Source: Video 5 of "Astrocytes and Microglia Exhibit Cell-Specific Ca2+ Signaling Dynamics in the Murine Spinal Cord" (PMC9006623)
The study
The authors record spontaneous calcium signals in astrocytes and microglia of the mouse spinal cord, in acute slices and in living mice with a chronic spinal window, and compare cell types, regions and preparations using automatic detection of active regions.

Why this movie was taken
It is an example of the in vivo astrocyte recordings, labelled "Astroglia WM in vivo (d1)": dorsal white matter, one day after laminectomy and window implantation. The mouse (about 12-13 weeks old, lightly anaesthetised with isoflurane) carries hGFAP-CreERT2 and a Rosa26 GCaMP3 reporter switched on by tamoxifen, so astrocytes express the cytosolic calcium sensor GCaMP3 (brighter when calcium rises). No stimulus is described. Two-photon imaging at 890 nm; single panel, one channel. The colours are a false-colour intensity scale, apparently dark blue (low) through green and yellow to white (high); the paper gives no key. The printed clock runs from 00:00 to 04:21 min over 125 frames, about 2.1 s apart if evenly spaced. Scale bar 20 µm.

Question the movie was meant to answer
Does calcium in white-matter astrocytes change over time without stimulation, and if so where, when and over what extent?

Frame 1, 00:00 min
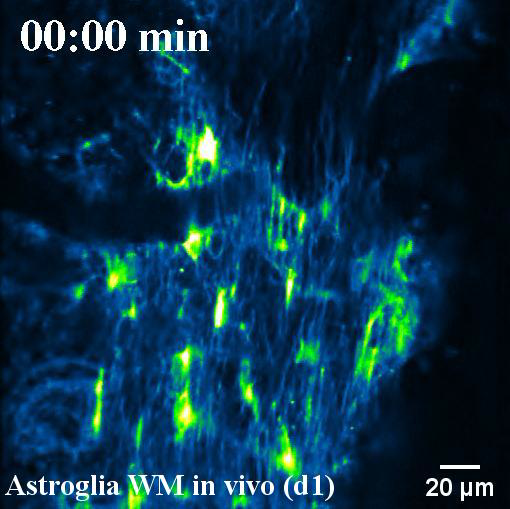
These are fibrous astrocytes of the dorsal white matter, glia that thread long processes between the bundled, myelinated axons of the spinal cord and send endfeet to blood vessels and the pial surface. Here the astrocytes make cytosolic GCaMP3, so the axons, myelin and vessels appear only as unlabelled gaps. In astrocytes generally, calcium rises when transmitters or ATP act on G-protein-coupled receptors and IP3 releases calcium from the endoplasmic reticulum, or when calcium enters through the plasma membrane. Such rises can stay within one process or spread through a cell and, through gap junctions or released ATP, to its neighbours. The recording asks which of these happens without a stimulus, although isoflurane may dampen activity and surgery the day before may provoke it.

At the start, fine processes run largely parallel, presumably following the axon tracts, and connect scattered brighter cell bodies and thick branches, many stretched along the same axis. Some processes curve around dark, rounded spaces, and broad dark bands cross the tissue; these are probably vessels bordered by endfeet. The brightest somata may hold raised calcium, but they also contain more cytosol and perhaps more sensor, so one frame cannot tell activity from resting brightness. No tissue-wide elevation is evident: most of the process meshwork is dim.

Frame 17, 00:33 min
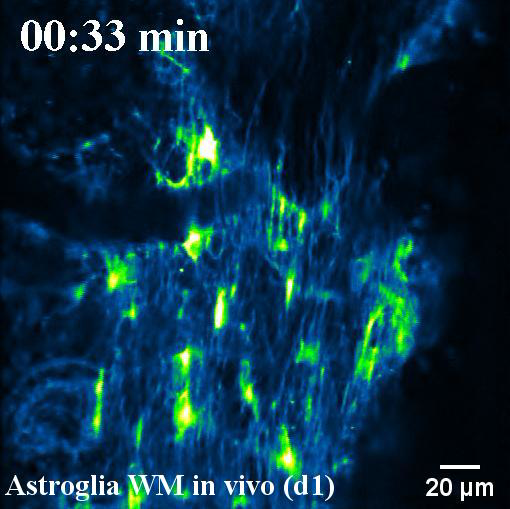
The astrocyte network stays essentially at rest for these 33 seconds: no soma flares, no wave crosses the meshwork, and most cell bodies and thick branches keep nearly the same GCaMP3 signal throughout. Astrocyte calcium transients typically rise and decay over seconds to tens of seconds, so this constancy suggests that most bright somata reflect resting calcium, cytosolic volume and sensor content rather than ongoing transients. A sustained elevation remains possible, and the brightest soma, beside the ring of processes, is at the top of the display scale, where a further rise would not show.

The exceptions are small and mostly downward. A short stretch beside a spindle-shaped, probable cell body dims within the first seconds, a process at the far upper edge of the tissue weakens, and the middle of a rod-shaped astrocyte next to the concentric arcs loses signal gradually over about 30 seconds. These could be local calcium falling back, but slow movement through the focal plane could do the same. GCaMP3 may also miss small rises in fine processes.

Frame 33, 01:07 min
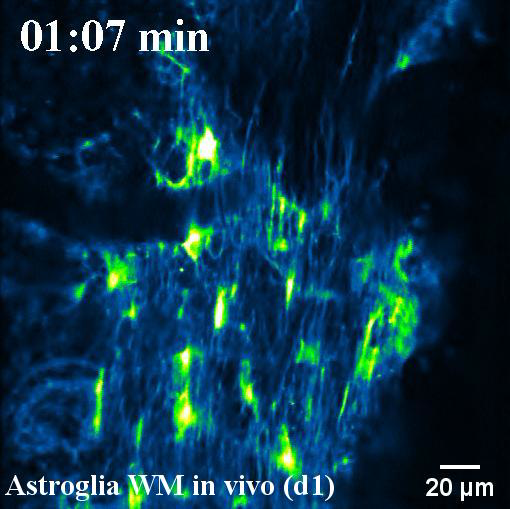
Individual astrocyte compartments now become active without a stimulus while most of the network stays at rest. First, from about 00:36, a thin process next to the lower end of the large cell cluster at the tissue edge brightens within about 8 seconds, along roughly 20 µm, and is still raised at 01:07. Then, from about 00:50, the outer upper part of that cluster rises and stays up. At almost the same time two spots elsewhere flash and fade within about 8 seconds: the free tip of the ring, and a short process beside the vessel-edge soma.

The cluster's lower outer part, between its two active sites, dims instead. This gives no evidence of a travelling wave; the sites may be independent microdomains, or linked out of plane, and a small focus change could explain part of the opposite shift within the cluster. By 01:07 a fine process far up the tract is also brighter, too distant to suggest direct spread.

Probably, local transmitter or ATP triggers IP3-dependent release or calcium entry within each compartment; GCaMP3 cannot distinguish these sources. The brief flashes suggest fast clearance, the plateaus sustained supply.

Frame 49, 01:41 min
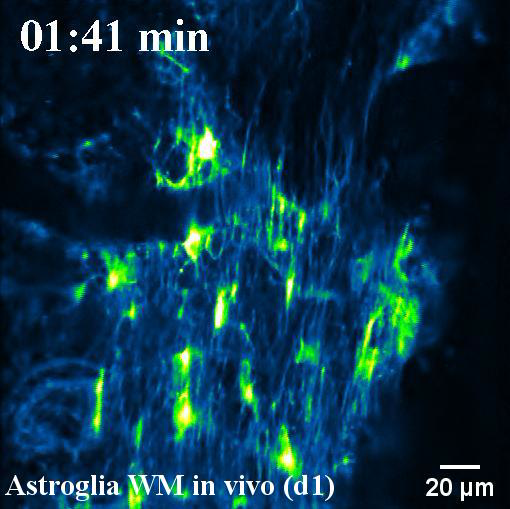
The active astrocyte compartments now separate by how long they stay active. The thin process below the edge cluster stays raised until about 01:13, then fades by about 01:30, so its earlier plateau was a slow, finite transient. Cytosolic calcium there was probably cleared by SERCA pumps into the endoplasmic reticulum and by extrusion across the plasma membrane. The cluster's outer upper part loses about half its rise by 01:22 and then holds, so clearance there is only partial; its lower outer part, which had dimmed, brightens again from about 01:35.

Around 01:17, fine processes along the edge of the dark, probable vessel band brighten over roughly 20 µm, then fall back within a few seconds. Between about 01:20 and 01:24 a short strand inside the ring, next to its bright soma, also flares and fades. Because the adjacent somata and the process group on the bridge's far side hold steady, brief local calcium rises are likelier than a focus shift. No signal visibly travels from one site to the other, and each single sighting leaves some doubt. Fainter process differences at 01:41 are uncertain because tissue motion distorts that frame.

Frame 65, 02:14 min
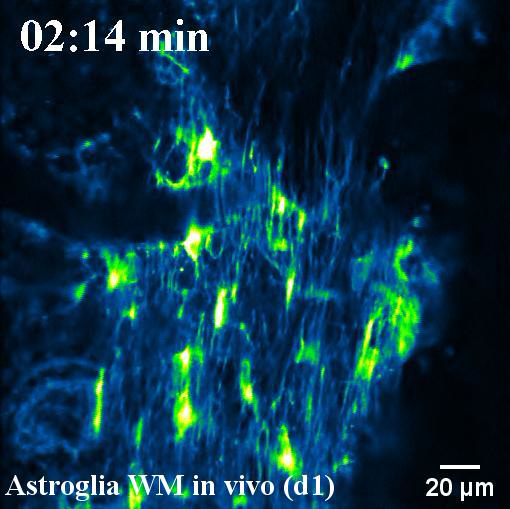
Astrocyte calcium activity stays local and begins to recur near the same place, while most somata hold steady. At about 01:47 the fine processes bordering the probable vessel band brighten again, this time mainly toward the far end of the bridge, then fall back within seconds. This makes the earlier single sighting more credible and suggests a repeatedly excitable perivascular domain, perhaps driven by renewed IP3-dependent release once stores and receptors recover. Slight vessel or tissue movement could still contribute.

The strongest event follows at about 01:53-01:56, just up the tract: two short processes at the upper edge of the bridge become bright and the fine mesh beside them flares over roughly 20-25 µm. The mesh falls back within about 4 seconds, but the two short processes stay raised for some 10 seconds or more, so neighbouring branches again clear at different rates. A small, rounded process tip at the upper tissue margin also brightens abruptly by 01:51, then decays more slowly. No wave links these sites.

From about 02:08 one spot in the process group on the bridge's far side brightens and is still raised at 02:14. The edge cluster's outer part remains moderately raised.

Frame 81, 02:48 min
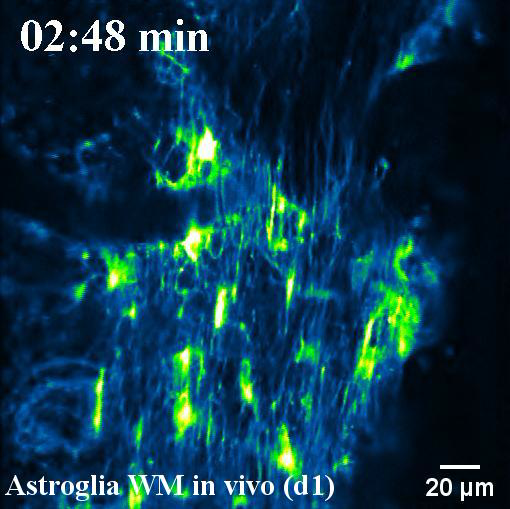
Astrocyte calcium still rises process by process. The clearest rise yet runs along one thin process beside the spot that was brighter at 02:14; that spot fades by about half without spreading. This process emerges around 02:25-02:31 and stays raised through 02:48 over about 25 µm, while its neighbours change little, which argues against a focus shift. Its lower part becomes prominent last, suggesting slow spread within the process, probably by IP3- and calcium-induced release from successive stretches of endoplasmic reticulum.

At about 02:21, fine processes crossing the probable vessel band below the ring and a thin branch descending from the vessel-edge soma brighten together, and both fade by about 02:31. The perivascular processes between them then rise a third time, at about 02:31-02:44, and weaken again, strengthening the case for a repeatedly excitable domain. Their closeness in time could reflect a shared local trigger, but no continuous wave joins them.

In the edge cluster, the lower end flares for about 6 seconds around 02:31, and the outer part then gains a small hotspot, perhaps a focal release or entry site. Most somata do not follow these events, although the vessel-edge soma has been brightening slowly.

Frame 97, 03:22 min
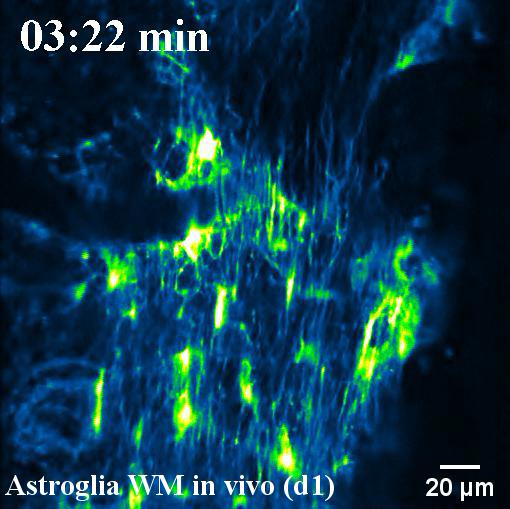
Astrocyte calcium now rises in a small group of compartments around the vessel-edge soma. Between about 02:57 and 03:09 that soma, short processes on both of its sides and the perivascular processes leading toward the bridge brighten together over roughly 40 µm, then partly fall back. The soma's saturated area grows by more than half, so a cell body joins its branches here, and this is the fourth rise of the perivascular processes. IP3 shared within one cell could unite them; the spot of tissue moving into focus is less likely because adjacent processes hold steady.

In the edge cluster, the long inner process brightens from about 03:05, and at 03:09 the process, the junction of the two limbs and a short spur beyond it flare together for some 6 seconds before settling to a raised plateau along roughly 30 µm. This looks like brief recruitment across a junction, by calcium or IP3 diffusion.

The thin process on the bridge's far side holds its rise until about 03:07, then weakens, a plateau of roughly 40 s followed by clearance. Fine processes crossing the vessel band below the ring brighten again at 03:11 and are dim by 03:15, about 50 s after their first rise. The rounded tip at the upper margin fades. Other somata stay steady, and no wave joins these sites.

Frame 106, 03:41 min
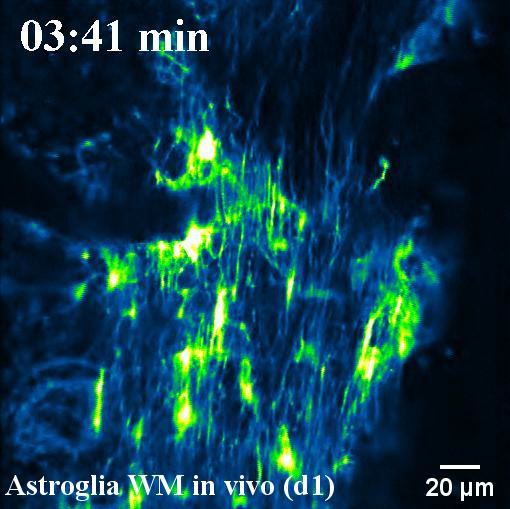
The astrocytes now move from isolated process events to a coordinated calcium rise across the central network. It builds abruptly: fine processes below the elongated soma strengthen from about 03:37, and by 03:41 the rise includes processes beneath the vessel-edge soma, the bridge to the ring, and those reaching the next soma down the tract, spanning roughly 100 µm. The raised area grows several-fold within about 4 seconds. The spindle-shaped cell body, paired lower cells and edge cluster as a whole change little, which argues against a general focus shift.

The processes beneath the vessel-edge soma, in the bridge and below the elongated soma reach half their rise within the same 2 s interval, so no single origin or wavefront is clear. Gap-junctional IP3 spread, released ATP, or a shared neuromodulatory input could each recruit them, with IP3-dependent release probably amplifying the rise. The vessel-edge soma's saturated area also expands, and the elongated soma is starting to fill out.

At the upper margin a thin, curled process brightens abruptly by 03:38, apparently at the earlier rounded tip, suggesting recurrence there. Its timing matches the central rise, so a common trigger is possible.

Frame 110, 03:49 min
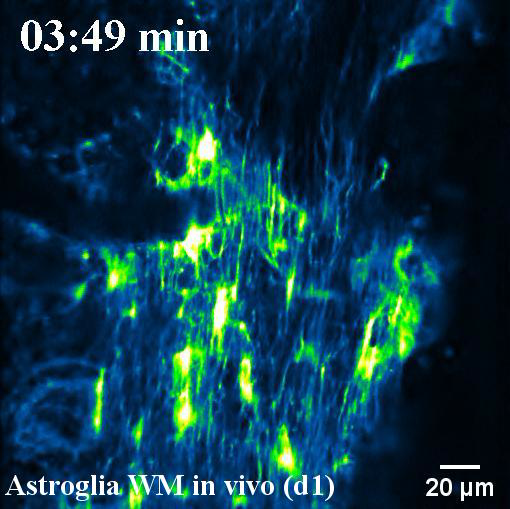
The coordinated calcium rise is now passing from the fine processes into cell bodies further down the tract, in sequence. The elongated soma below the vessel-edge soma fills out by 03:43 and stays enlarged at the top of the display scale. The arched process leaving it then brightens, and the soma at the arch's far end begins to rise about 4 seconds after the elongated one, some 40 µm away. That is about 10 µm/s, similar to the slower part of calcium waves in cultured astrocytes (PMC5640625). The next soma down the tract also brightens early. Meanwhile the bridge to the ring and the fine processes beneath the vessel-edge soma fade, most of them by 03:45-03:49.

This order, most processes first and somata later and longer, fits calcium or IP3 from many branches converging on the soma; spread from fine processes to somata over seconds is known in hippocampal astrocytes (PMC11089000). Thin branches, with more membrane per volume, probably also clear calcium faster than the bulky soma.

An oblique process below the bridge brightens late, around 03:43-03:47. The edge cluster as a whole does not join, although its lower end dims. The curled process at the upper margin falls by about half but remains raised.

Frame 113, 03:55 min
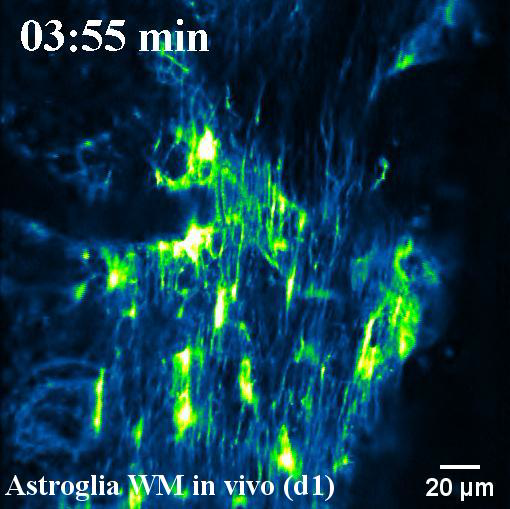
The regional calcium rise is now ending down the tract, while activity persists or returns at the vessel edge. The elongated soma that filled out by 03:43 narrows in saturated area from about 03:51, and its lower processes and the arched process fade with it. The small mesh beside it is also weaker, and the next soma down the tract loses most of its gain. The most distant cell, the lower of that pair, shows only a small rise and reaches its peak last, at about 03:53, about 50 µm down the tract from the elongated soma and some 10 s after it filled out. The rise therefore weakened as it moved on. Most fine processes recovered before the somata, probably as SERCA and plasma-membrane pumps overtook release in the larger cytosolic volume.

Meanwhile, the vessel-edge soma stays saturated, and the stretch of process along the vessel border on its far side from the bridge brightens over roughly 10-15 µm. Processes in the bridge toward the ring also regain a little signal by 03:55, so their earlier fading was not a complete shutdown. Renewed IP3-dependent release or spread from the still-active soma could explain both. The edge cluster and the lowest large soma hold steady, which argues against a general focus shift.

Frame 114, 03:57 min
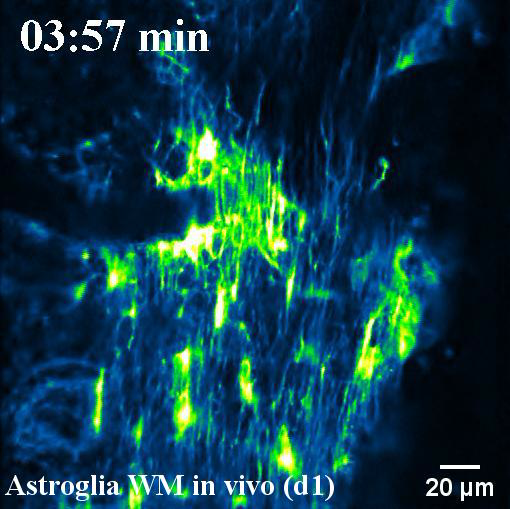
The astrocyte network launches a second, more intense regional calcium rise, this time up the tract from the vessel-edge soma. Within a single interval of about 2 s, the bridge processes between that soma and the ring brighten together, and so does the process group on their far side. The active territory is roughly 45 by 60 µm, and several strands reach the top of the display scale. The bridge's recovery at 03:55 now looks like the start of this rise.

The vessel-edge soma's saturated area extends into its adjoining branches, while the elongated soma down the tract, the edge cluster and lower somata change little, so a general focus shift is unlikely. Crossing this territory from the soma would need about 20 µm/s or more, fast for many astrocyte waves. A shared trigger, such as noradrenaline or ATP, acting on branches already primed with IP3 is therefore plausible, but a rapid wave between frames cannot be excluded.

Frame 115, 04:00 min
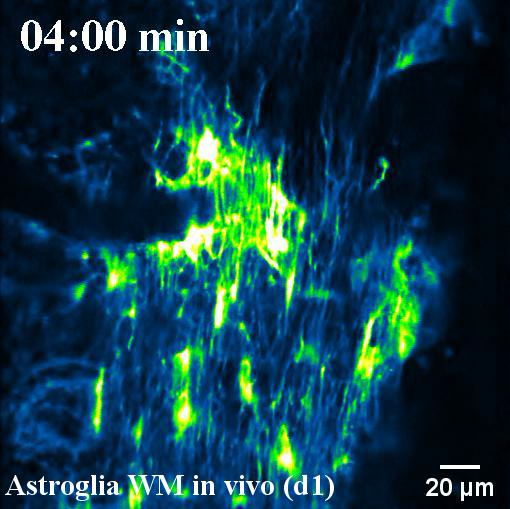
The second regional calcium rise both deepens and widens over these roughly 2 s: the raised territory grows by about 40% and its average signal by about 30%. It grows strongest on the side of the bridge away from the vessel-edge soma. There, strands that were separately bright merge into an almost continuous saturated stretch about 30 µm long, while the bridge mesh changes less. Recruitment was therefore not complete in the first step, and build-up continues where it began, as expected if IP3 receptors release calcium regeneratively within branches already engaged; GCaMP3's own lag may contribute.

The spread is clearest at the margins. The oblique process leading from this group toward the spindle-shaped cell body brightens over about 15 µm, and that body's upper end gains signal. The ring's bright soma now joins, its saturated area growing by over a third, together with processes beside it and a thin wavy process just up the tract. These outward steps fit diffusion of calcium or IP3 along branches, possibly through gap junctions, although delayed local responses to a shared trigger would look similar.

The vessel-edge soma has stopped rising, and the elongated soma, edge cluster and lower somata do not join in, so the rise remains regional.

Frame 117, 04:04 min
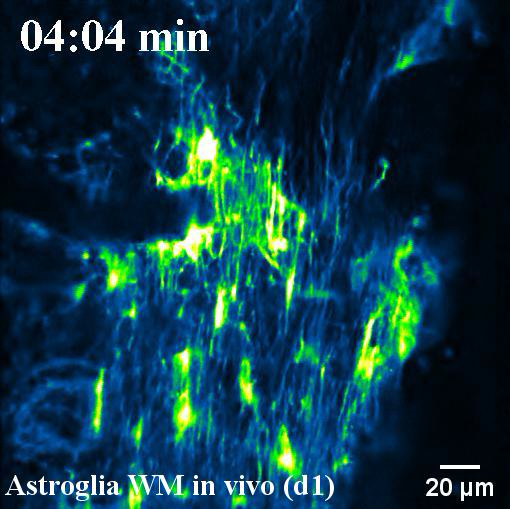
The second regional calcium rise has passed its peak, and the astrocytes are now clearing calcium from its centre, about 4-7 s after it began. The bridge meshwork starts to dim by 04:02 and is clearly weaker at 04:04, having lost most of its gain, while the saturated stretch on its far side breaks back into separate strands. The wavy process up the tract and the oblique process also fall. The ring's bright soma loses less, fitting slower clearance from a larger volume. The vessel-edge soma does not follow that rule: its saturated area shrinks by about a quarter, to its level before this rise, so cell bodies recover at different rates. SERCA and membrane pumps probably now outpace release as IP3 receptors inactivate or stores run down.

As the centre falls, one fine beaded process about 30 µm up the tract from the ring's soma continues to brighten. This opposite change argues against a general focus shift and suggests limited late recruitment outward, though local movement could contribute. The honeycomb-like mesh farther up stays unchanged, so no wave visibly travels on. The edge cluster and lower somata remain steady.

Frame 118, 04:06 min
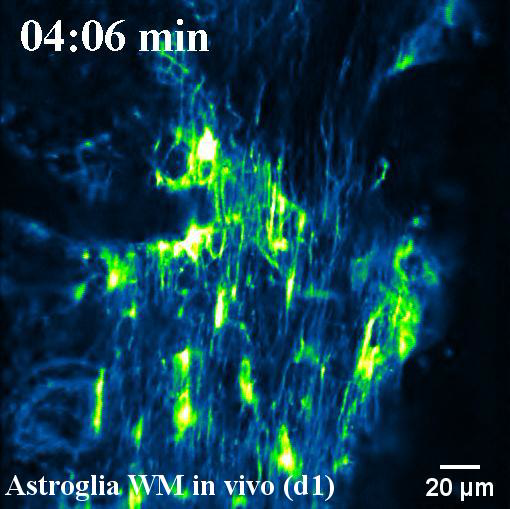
The astrocytes keep clearing calcium from the second regional rise, unevenly from branch to branch. The finest meshwork in the middle of the bridge is almost back to its level before the rise, leaving individual strands distinct. The two longer processes running down from the ring's soma and the looped process beside the vessel-edge soma hold much of their signal. On the far side, the strands stay raised but their saturated stretches thin, and the oblique process toward the spindle-shaped cell body is nearly back to its earlier level.

The ring's soma and the vessel-edge soma both keep a saturated centre, but it shrinks in each, so calcium is falling in the cell bodies too. The ring's soma lags the bridge by about 2 s, which fits faster clearance where membrane area is large for the volume; saturation hides how far its centre has fallen. The looped process, which does not dim with the mesh, may still be receiving calcium or IP3 from the adjoining soma.

The beaded process up the tract holds its late gain without any onward spread. The edge cluster and lower somata remain essentially steady, so this is a regional recovery rather than a general loss of focus.

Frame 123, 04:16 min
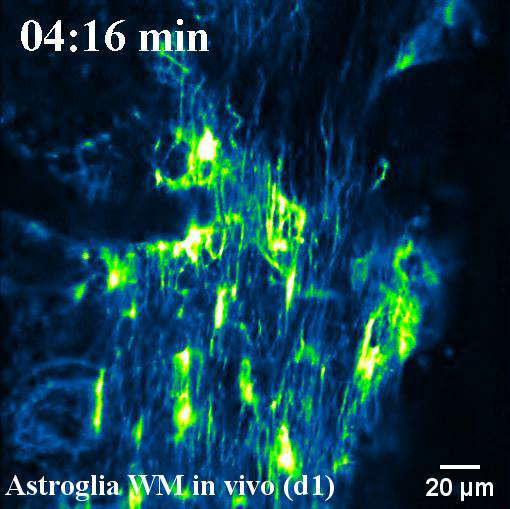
The astrocytes finish clearing calcium from the bridge and then, at two separate places, start a new rise. The bridge meshwork is back near its earlier level by about 04:08 and stays there, while the far-side strands, the looped process beside the vessel-edge soma and the ring's soma hold part of their signal, so a raised calcium level persists in some compartments.

At about 04:16, within one 2 s step, the lower, outer part of the far-side group fills in over roughly 20 µm. The oblique process leading to the spindle-shaped cell body and that body brighten at the same time. Simultaneously, the lowest large soma and the fine branches above it gain signal, about 90 µm farther down the tract, while the tissue between changes much less. Two foci so far apart at one moment are hard to explain by spread of IP3 from either; a shared input along the tract, or out-of-plane connection, is likelier. Within each focus, renewed IP3-dependent release in branches that have recovered probably drives the rise.

The elongated soma and paired somata remain steady, and the edge cluster as a whole changes only slightly, so this is not a general focus shift, although a small focus change could contribute locally.

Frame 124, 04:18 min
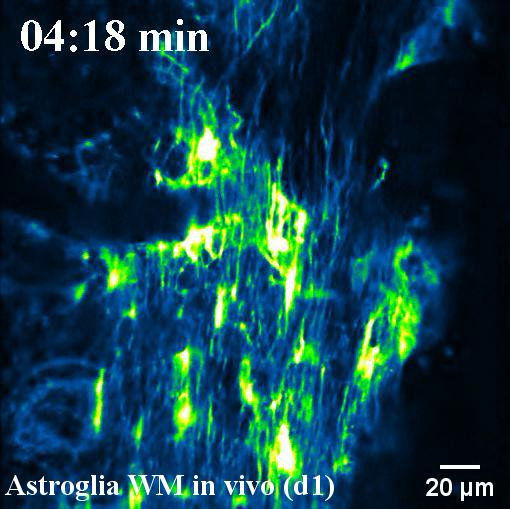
The astrocytes' third calcium rise, begun at two foci at 04:16, now becomes the broadest. Within about 2 s, the far-side group's strands saturate and the spindle-shaped cell body fills out. The lowest large soma and its surrounding branches strengthen further, and the tissue between the two foci joins, including a short process about 30 µm below the spindle-shaped body. The looped process brightens beside the vessel-edge soma, and branches around the ring's soma, including the wavy process, regain signal.

Fine processes far up the tract also brighten, so activity spans at least 200 µm along the tract. In its lower part it keeps to a strip mostly 30-45 µm wide, while the edge cluster, paired somata and elongated soma on either side change little, which argues against a general focus shift.

Such near-simultaneous recruitment along so much of the tract is hard to explain by IP3 diffusion through gap junctions alone. A shared input is likelier. Activity in the bundled axons could give a strip parallel to the tract; noradrenaline, which drives astrocyte calcium in the dorsal horn (PMC8108464), would probably act more widely unless cells differ in responsiveness.

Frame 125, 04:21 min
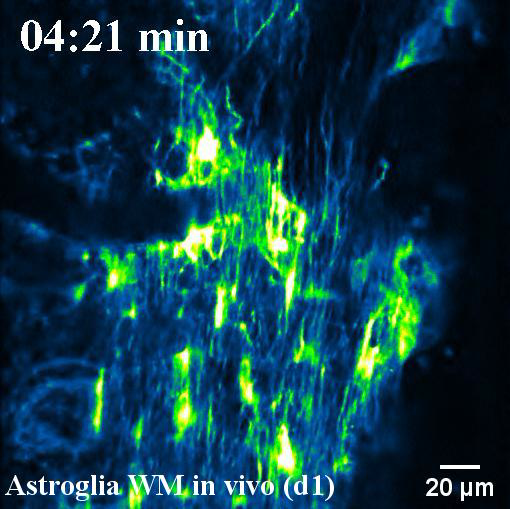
The astrocytes are already clearing calcium from the lower part of the third rise, while its upper reaches stay active. Over these last 2-3 s, the spindle-shaped body narrows, the oblique process feeding it dims, and the short process below it loses its saturated stretch. Branches around the lowest soma fade most, and that soma shrinks. The far-side strands weaken unevenly, their lower part more than their upper, whereas the ring's soma, the branches above it and the wavy process gain further, the vessel-edge soma holds, and the processes far up the tract largely hold.

Activity is therefore shifting up the tract: pumps outpace release first in the strip where the rise began, while cells at its upper end are still responding. A late wave or a delayed response to a shared input could both do this. Movement is a poor explanation, because the lower rise built and fell over three frames while the edge cluster and paired somata beside it kept their position and signal, although a local focus change cannot be excluded.

Without a stimulus, then, these astrocytes show local, partly recurring process events for over three minutes, then repeated regional rises in the last minute, whose trigger GCaMP3 alone cannot identify.

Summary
Fibrous astrocytes in spinal white matter hold cytosolic calcium low by pumping it into the endoplasmic reticulum and out of the cell. Known triggers are receptor-driven, IP3-dependent release and calcium entry; GCaMP3 reports the rise but not its source. For the first 33 s, the network was nearly quiet. From about 00:36 to 03:22, single processes or small groups rose, some for seconds and others for tens of seconds; processes along the probable vessel edge were active repeatedly, the last time with the vessel-edge soma (about 02:57-03:09). The edge cluster's outer part rose from 00:50, fell about halfway by 01:22, and flared again at 03:09. From about 03:37, activity became regional. A first rise spanned about 100 µm by 03:41 and then passed down the tract from soma to soma, weakening, until about 03:53. A second began at 03:57 in the bridge between the ring and vessel-edge somata, grew until about 04:00-04:02 and was clearing by 04:04. A third began at 04:16 at two foci about 90 µm apart, filled a strip along the tract by 04:18 and was still active in its upper part at 04:21. Most fine branches recovered before somata, but not all.

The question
Yes, calcium in these astrocytes changes without an applied stimulus. Early events mostly covered roughly 15-40 µm, as the comparison of 00:00 with 02:14 shows; later rises recruited many processes and some somata over about 60-100 µm, and at least 200 µm along the tract in the last. The 03:49, 04:04 and 04:21 frames show different combinations of active cells while other somata stay steady, which argues against a general focus change. A recording of astrocytes two days after surgery in the same study also shows one spontaneous regional rise, near its start, followed by minutes of near quiet, so such events are not unique to this movie. The movie answers clearly whether, where and when the signal changes. It answers extent only partly, because of the single plane, saturated somata, 2 s sampling, and a slow brightening over minutes around the edge cluster and vessel-edge soma that could be calcium or gradual focus drift. It does not identify the trigger.

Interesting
First, the bridge and vessel-edge territory joined all three regional rises, the third only weakly, whereas the elongated soma clearly joined only the first. The rises also differed in form: the first moved through somata at roughly 5-10 µm/s, as a wave would, while the third appeared at distant sites within 2 s, as a shared input would. The recurrence is fairly certain, the cause unknown. Noradrenaline imaging with arousal recording, axonal calcium imaging, alpha-1 or P2Y1 blockade, and IP3R2 deletion could separate these explanations.

Second, fine processes along the probable vessel edge brightened at about 01:17, 01:47, 02:31-02:44 and 02:57-03:09, before the regional rises, though not always over exactly the same stretch. This could reflect coupling to vessel tone, but slight vessel movement could mimic it; my confidence is moderate. Labelling plasma and recording vessel diameter alongside calcium, with a calcium-insensitive astrocyte marker, would test this.

Third, the edge cluster kept its own rhythm: slow, partly opposite changes in its limbs, brief flares at about 02:31 and 03:09, and little response as a whole to the regional rises. It may be locally stressed by surgery or weakly coupled to neighbours. Its independence is likely real, the slow part less certain because of possible focus drift, the cause speculative. Lifetime-based calcium imaging, repeated over days after surgery, and dye-coupling measurements would help.

